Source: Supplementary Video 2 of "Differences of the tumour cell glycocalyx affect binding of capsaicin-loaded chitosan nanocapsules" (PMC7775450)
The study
The authors compare the sugar coat (glycocalyx) of human bladder cancer, benign urothelial and melanoma cell lines, and test how positively charged chitosan nanocapsules, used to carry the lipophilic cytotoxic drug capsaicin, interact with these cells.

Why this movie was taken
It is a representative live-cell recording of UROtsa cells, a benign immortalised human urothelial line, treated with capsaicin-loaded nanocapsules at 250 µM capsaicin (2.8 × 10^12 particles per mL). A companion movie shows T24 bladder cancer cells under the same treatment. Single panel: time-lapse phase contrast (grey) with fluorescence (green) overlaid. The green is most likely the lipophilic dye DiO carried in the nanocapsules, though the movie legend does not name it. Cells were kept at 37 °C and 5% CO2. Images were taken every 5 min for 10 h; the printed clock is hh:mm:ss. Scale bar 50 µm.

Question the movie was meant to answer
Over 10 h with the nanocapsules, where and when does green signal appear, and does the appearance of the cells change?

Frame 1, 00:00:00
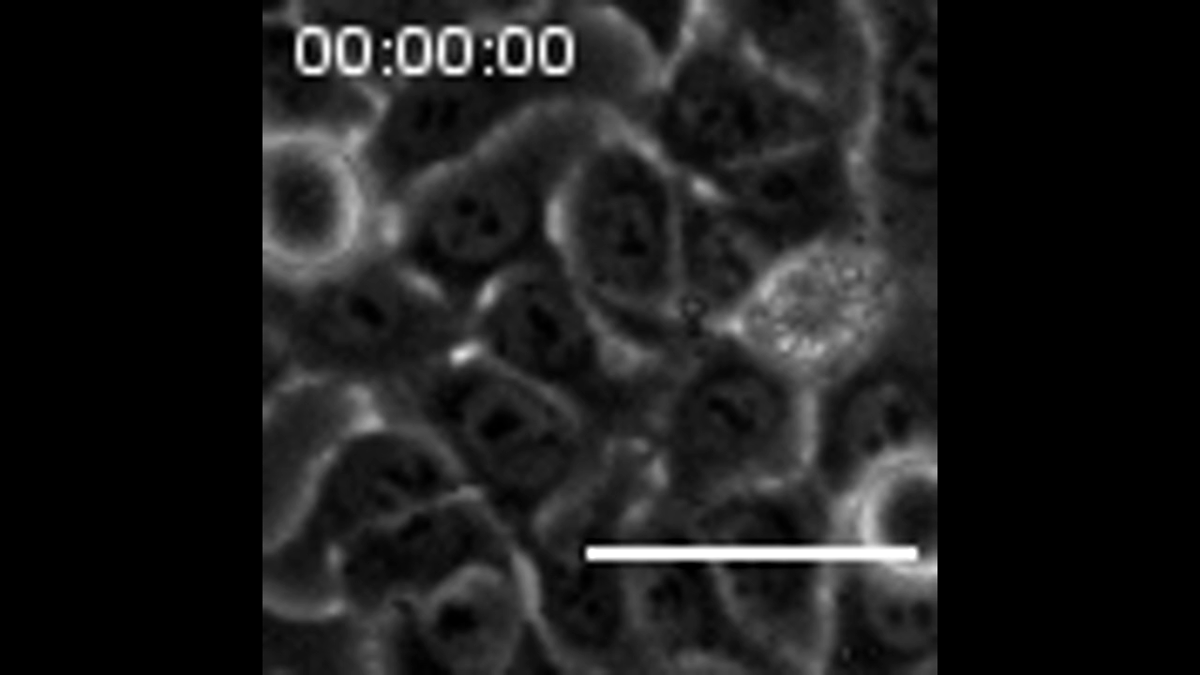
UROtsa cells form a nearly confluent epithelial sheet, flattened against one another, with nuclei carrying one or more dark nucleoli and phase-bright borders where neighbours meet or overlap. As in other urothelial cells, their membranes should carry a glycocalyx of glycoproteins and glycosaminoglycans, whose sialic acid and sulphate groups give the surface a net negative charge. Positively charged chitosan capsules should stick to this coat electrostatically, and the cell may then internalise them by endocytosis or take up lipophilic cargo through the membrane. The experiment asks whether that contact delivers label to these benign cells, and whether 250 µM capsaicin, a TRPV1 agonist that at high doses can also disturb mitochondria and calcium balance, harms them.

At time zero no cell shows detectable capsule fluorescence, so any binding is still below detection; individual nanocapsules are too small to resolve here. Most cells look healthy: spread, attached, with smooth nuclei. Two cells at the edges of the field are rounded with strong halos, either entering mitosis or loosening from the substrate; one frame cannot decide. One cell is already thick, granular and tapered, probably stressed or vacuolated. Because this precedes any visible label, it may be background variation in the culture rather than a capsule effect.

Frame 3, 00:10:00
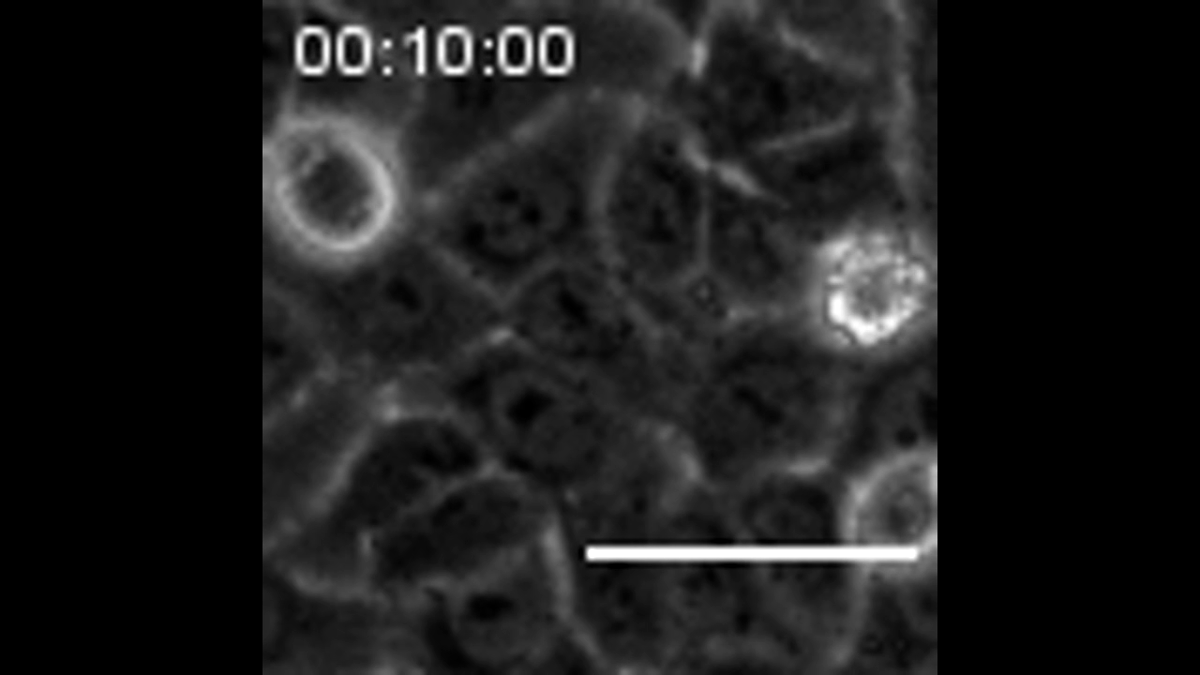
The granular cell is detaching from the sheet. It withdraws the tapered process that reached its neighbours and contracts from about 27 µm long to a compact ball of about 17 µm, and its cytoplasm condenses into coarse, refractile lumps around a greyer centre. Rounding this fast implies actomyosin contraction combined with release of substrate adhesions. The lumpy contents suggest a dying cell, perhaps early apoptosis, more than mitosis. Because it already looked abnormal at time zero and no capsule label is visible, capsaicin cannot be blamed from this cell alone.

The two rounded cells behave differently. One stays smooth-edged and round, still compatible with mitosis. The other loses some of its halo, shows internal structure and edges toward its neighbours, so it may be respreading, although a small focus change could contribute.

The rest of the sheet stays spread and in contact, with intact nuclei and nucleoli, so there is no general acute toxicity or detectable capsule accumulation at 10 min.

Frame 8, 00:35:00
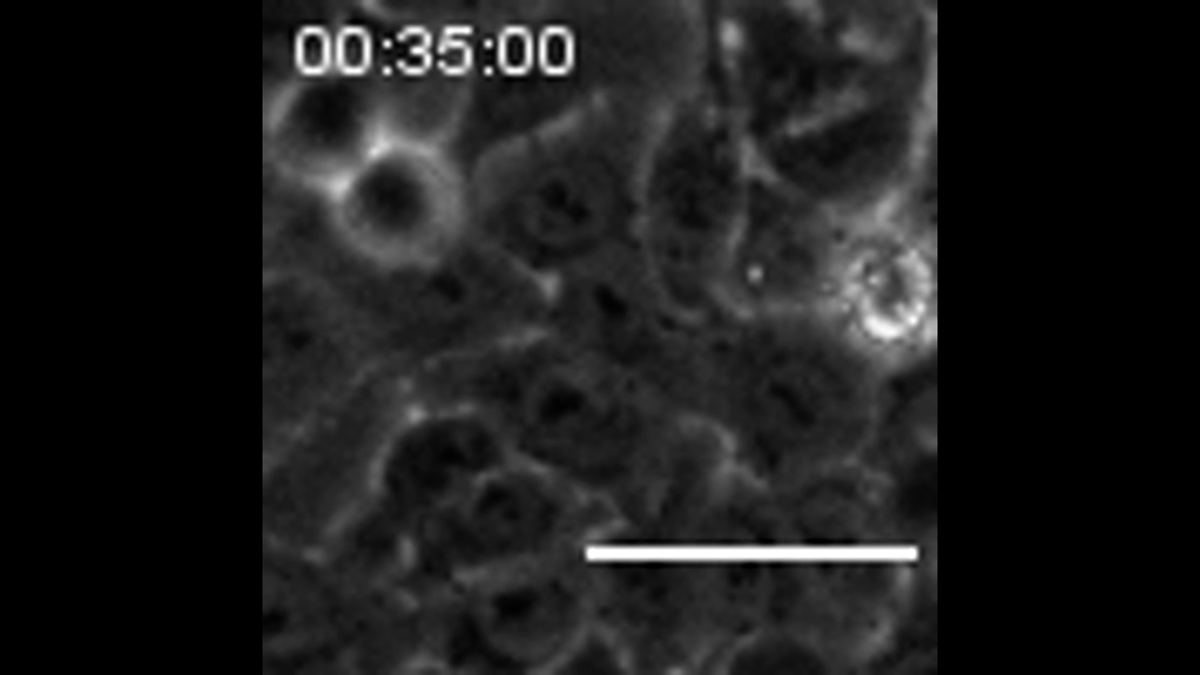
The smooth round cell was in mitosis and now completes division, so this UROtsa cell could still carry out cytokinesis under capsaicin-capsule treatment. It is oval at 10 min, pinched into a dumbbell by 15 min and two rounded daughters by 20 min, as expected when an actomyosin ring constricts between separating chromosome sets. The bar-like structures inside each daughter are probably condensed chromatin. By 35 min the daughters are still rounded and touching, but wider and with weaker halos, suggesting early respreading. Some of this is focus change, since a small particle in the sheet flips from dark to bright at the same time.

The granular cell has not recovered: it bulges, then shrinks to a lumpy core of about 12 µm, strengthening the case for cell death. The other rounded cell is lost at the field edge as the field drifts, so its fate is unresolved. Neighbours keep their contacts and nucleoli, and no capsule label is detectable.

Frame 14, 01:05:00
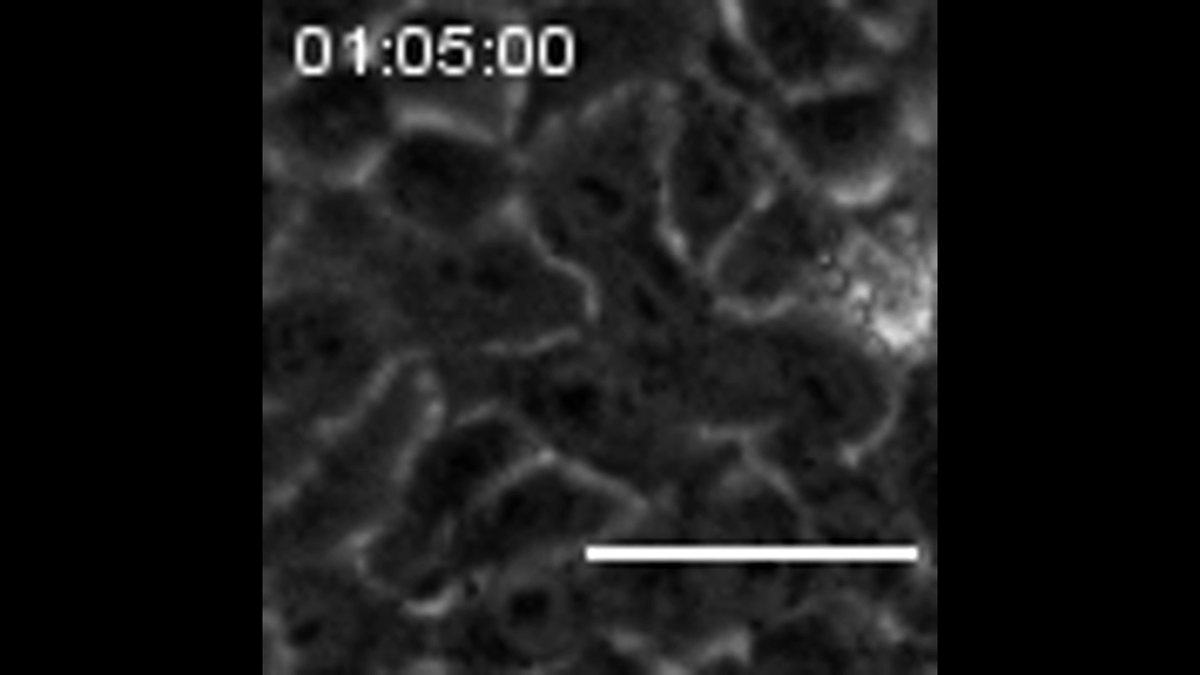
The two daughters are re-entering the sheet, so these UROtsa cells can still rebuild adhesions after division in the presence of the capsules. The clearer daughter goes from a haloed ball about 18 µm across to a low, polygonal cell about 20 µm wide. Its halo fades steadily from 45 to 60 min as it forms straight borders with its neighbours, presumably as cortical tension relaxes and integrin and cadherin contacts re-form.

The dying cell loses its compact outline from about 45 min and becomes a loose, granular patch with small particles around it. Fragmentation or late membrane failure would fit, but defocus blurs the outline and leaves the mode of death open.

Nearby cells rearrange without losing contact: an elongated cell withdraws its lower end by several micrometres, and borders become sharper and more sinuous, probably from ruffling and overlapping edges, with some focus change. No capsule label is detectable yet, and there is no sheet-wide rounding at 65 min.

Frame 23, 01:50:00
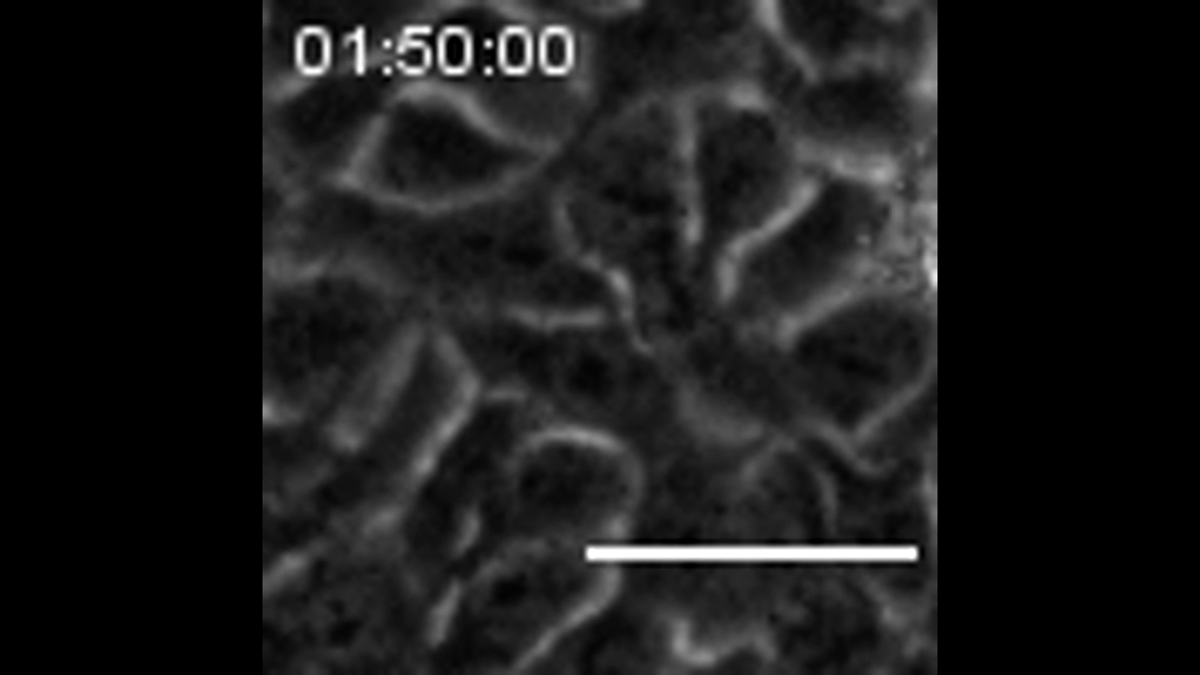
The sheet is remodelling around the dying cell. A neighbour's visible body lengthens from about 13 to 24 µm toward the granular remains, whose refractile core moves out of view at the field edge while scattered particles stay beside the neighbour. It is probably spreading by lamellipodial protrusion into vacated substrate, as epithelial cells do around apoptotic neighbours, though thinning debris may also simply uncover it, and field drift exaggerates the debris's movement.

The clearer daughter of the first division completes its integration: it flattens into a polygon by 01:15 and a lens-shaped cell with a continuous bright border from 01:30, so it keeps the contacts it rebuilt.

Elsewhere, a wedge-shaped cell loses its pointed tip. The tip blunts by 01:30, passes through a bright knob at 01:35 and becomes a smooth rounded edge by 01:50, suggesting local adhesion release and actomyosin contraction. Many borders brighten together, so focus probably contributes. This could be ordinary motility or an early capsaicin response; without untreated cells, neither can be assigned.

No capsule label is detectable at 110 min, and most cells remain attached.

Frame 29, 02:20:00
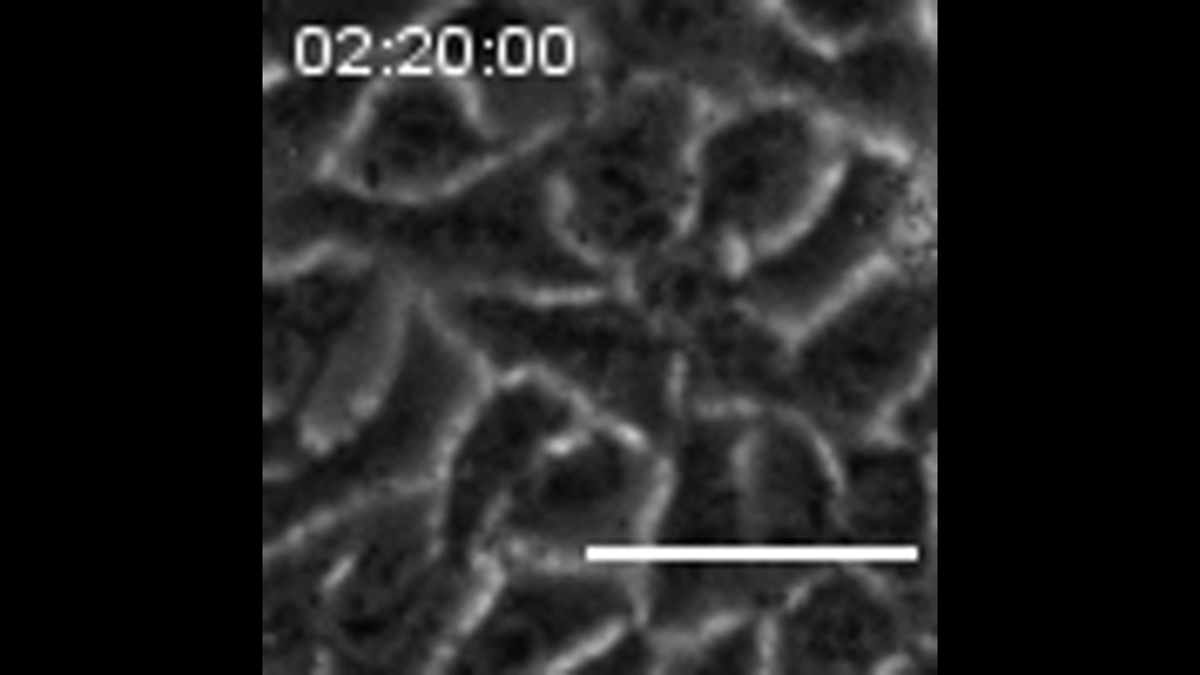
The UROtsa sheet is still exchanging neighbours and tightening its contacts rather than breaking up. In the lower part, a dark elongated cell advances its upper end by roughly 10 µm along the crown of a rounded neighbour. The neighbour's single smooth border has become a three-way junction by 02:05, which then holds. Lamellipodial spreading along a cadherin-based contact would explain this, although one cell edge may simply be riding over the other. The rounded neighbour's contact with the next cell sharpens from 02:10, and its lower edge turns thick and irregular by 02:20, probably from ruffling or overlap.

In the upper sheet, one cell of the adjoining pair rounds its outline, and a bright knob forms at its lower tip by 02:20, consistent with local retraction or a small bleb. Many borders brighten together, so focus may exaggerate the apparent tightening. Capsule fluorescence is still undetectable at 140 min, so these changes cannot be tied to visible uptake, and no further cell is clearly detaching.

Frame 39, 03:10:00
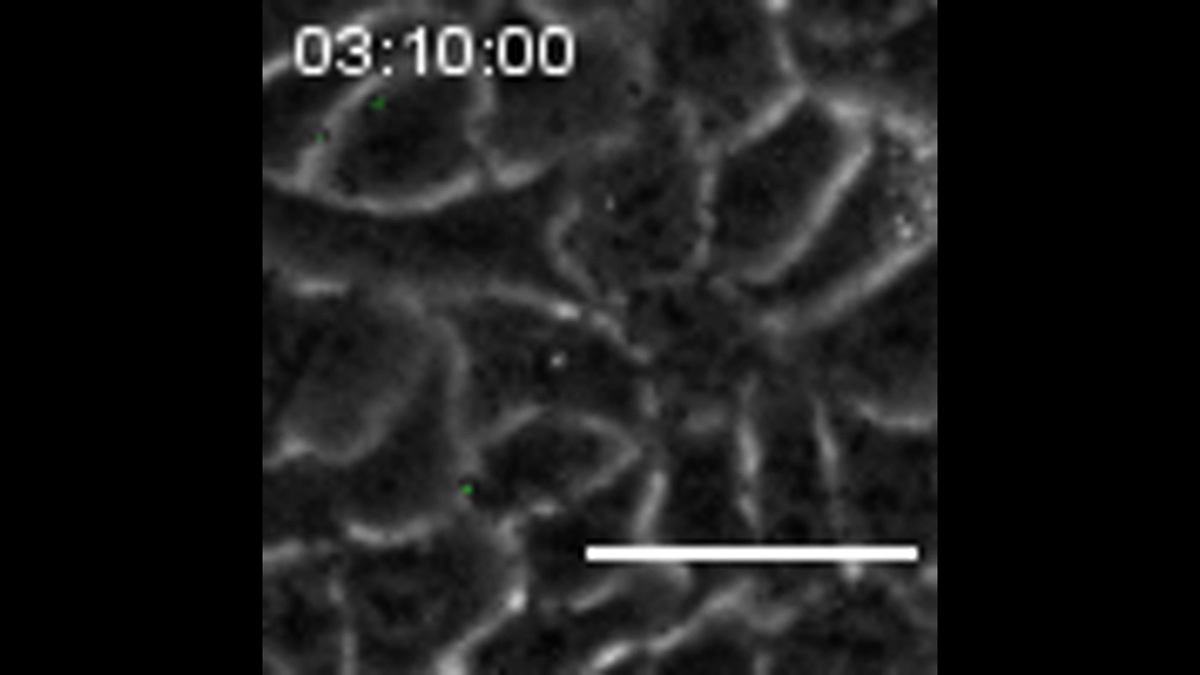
Capsule-associated label first becomes detectable in the UROtsa sheet at 02:30, as a few isolated puncta rather than a diffuse membrane stain. The brightest sits on the border between the dark elongated cell and its neighbour. It is missing at 02:35 and 02:55 but present from 02:40 to 02:50 and again, faintly, from 03:00 to 03:10 beside the same small dark granule, so probably one persistent object hovers near the detection threshold. Another appears over the upper-central cell at 02:40 and is found there until 03:05. By 03:10 two faint puncta lie over or beside the lens-shaped daughter of the first division, so a newly divided cell also acquires label. These may be capsule clusters bound to the glycocalyx or endosomes holding them; position alone cannot show internalisation. First detection need not be first binding, since single capsules would fall below this threshold.

The elongated cell turns from an upright crescent into a broad, leaf-shaped cell as its border with the rounded neighbour swings nearly horizontal, probably through protrusion and junction remodelling, or one cell sliding over the other. The upper cell's knob is gone by 02:35, so that retraction or bleb was reversible. No new cell rounds up or detaches, so sparse label does not coincide with visible toxicity.

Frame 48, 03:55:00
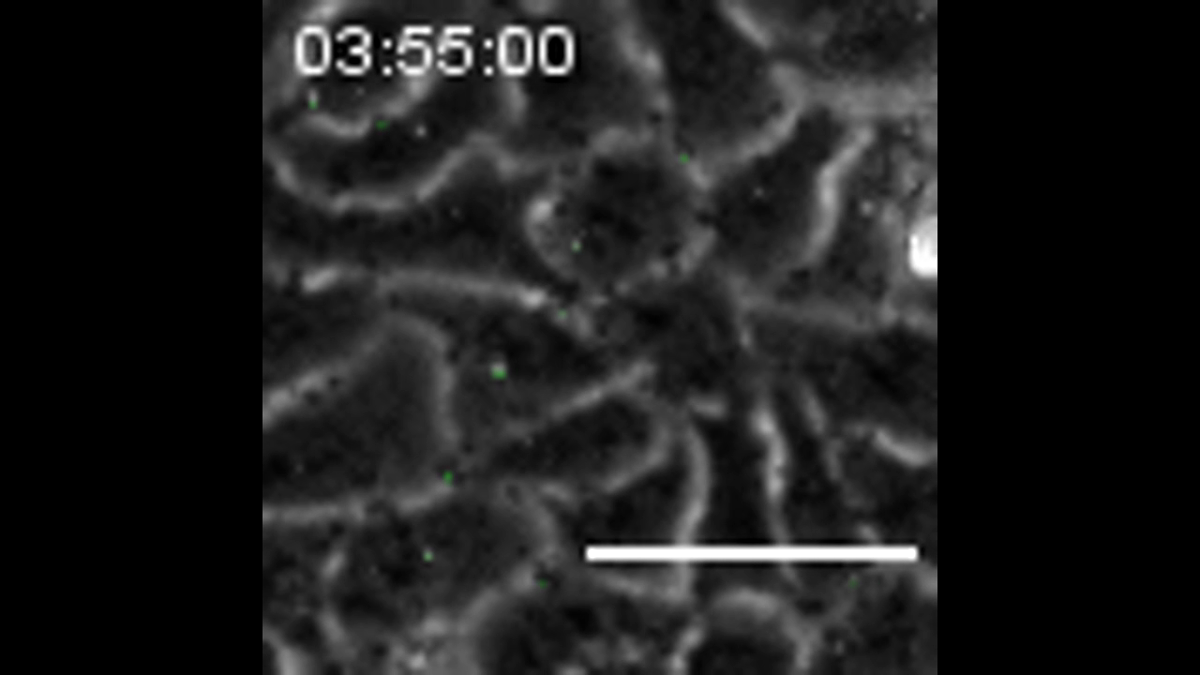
Capsule label is building up on or in the UROtsa sheet, still as discrete puncta: about three are detectable at 03:10 and roughly ten by 03:55, spread over several cells and along borders. The punctum over the upper-central cell reappears at 03:15 and stays with it, so this label is retained rather than merely passing by. In the cell just above the leaf-shaped one, a phase-bright granule already present at 02:45 gains label by 03:40 and is labelled in every frame after that. A vesicle may be gathering capsules, though a surface cluster is possible. This fits gradual binding and perhaps endocytosis, but internalisation remains unproven.

The upper-central cell becomes nearly circular by 03:50 without a strong halo, probably through rising cortical tension. Elsewhere, a neighbour pushes a lobe into the labelled daughter of the first division, and a steep border swings almost horizontal and fades, suggesting spreading or overlap. A very phase-bright body enters at the field edge from 03:40, beside the granular remains of the dying cell; it is probably that cell's condensed core coming back into view rather than a new death. The rest of the sheet stays attached, with no general toxicity visible.

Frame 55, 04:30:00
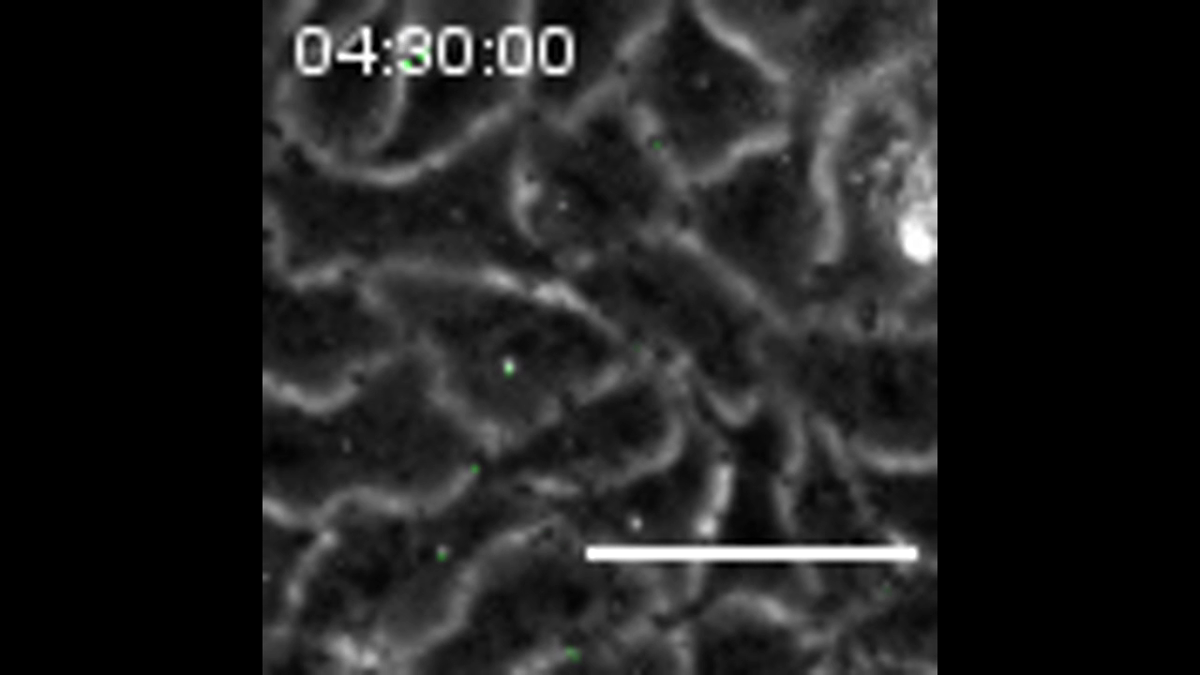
The UROtsa sheet keeps the label it has captured, but the number of labelled spots has stopped rising clearly: roughly eight to ten puncta are detectable at both ends. The cell above the leaf-shaped one holds its labelled granule throughout, and a pair in the upper daughter cell shifts together with a curved border, so these capsules are probably attached or endocytosed. The circular cell's granule loses detectable label after 04:00; focus or dye dimming could explain this, so it need not mean release.

That cell's rounding was reversible. It becomes angular by 04:10, and from 04:20 a continuous oblique border forms along its lower neighbour, consistent with spreading and junction remodelling. The granule-bearing cell broadens as the adjoining cell's domed edge recedes.

Around the bright body at the field edge, coarse granules become more prominent and a border curves around them by 04:30. These are probably the remains of the cell that died early on, now being bordered by its neighbours. They show no label, and the rest of the sheet remains attached.

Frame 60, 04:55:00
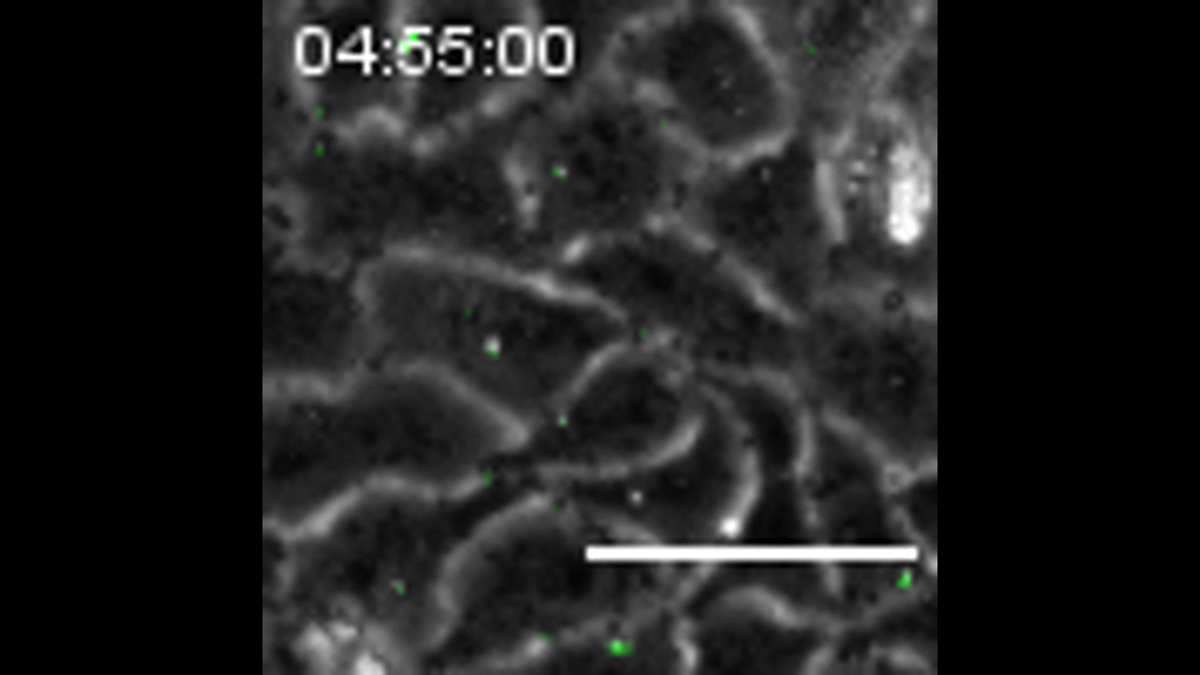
The UROtsa sheet resumes accumulating capsule label: roughly eight detectable puncta at 04:30 become about fifteen by 04:55, though detection still flickers. A spot along a lower cell border is brighter and larger from 04:40 onward, as expected if capsules cluster on the glycocalyx or gather in an endosome. The cell above the leaf-shaped one keeps its labelled granule, and the formerly circular cell's granule is labelled again at 04:55. This favours fluctuating detectability over release, although new capture is possible. Internalisation remains unproven.

Neighbours continue to trade territory. Right of centre, a cell withdraws its narrow lower tip by about 7 µm from 04:40, and the cell below arches into the space, probably by coupled retraction and protrusion. The angular upper cell becomes oval, perhaps through rising cortical tension.

The unlabelled bright body, probably the core of the cell that died early on, comes more fully into view as a bar, and a refractile patch brightens at the lower field edge. Neither needs a new death, and the sheet stays attached.

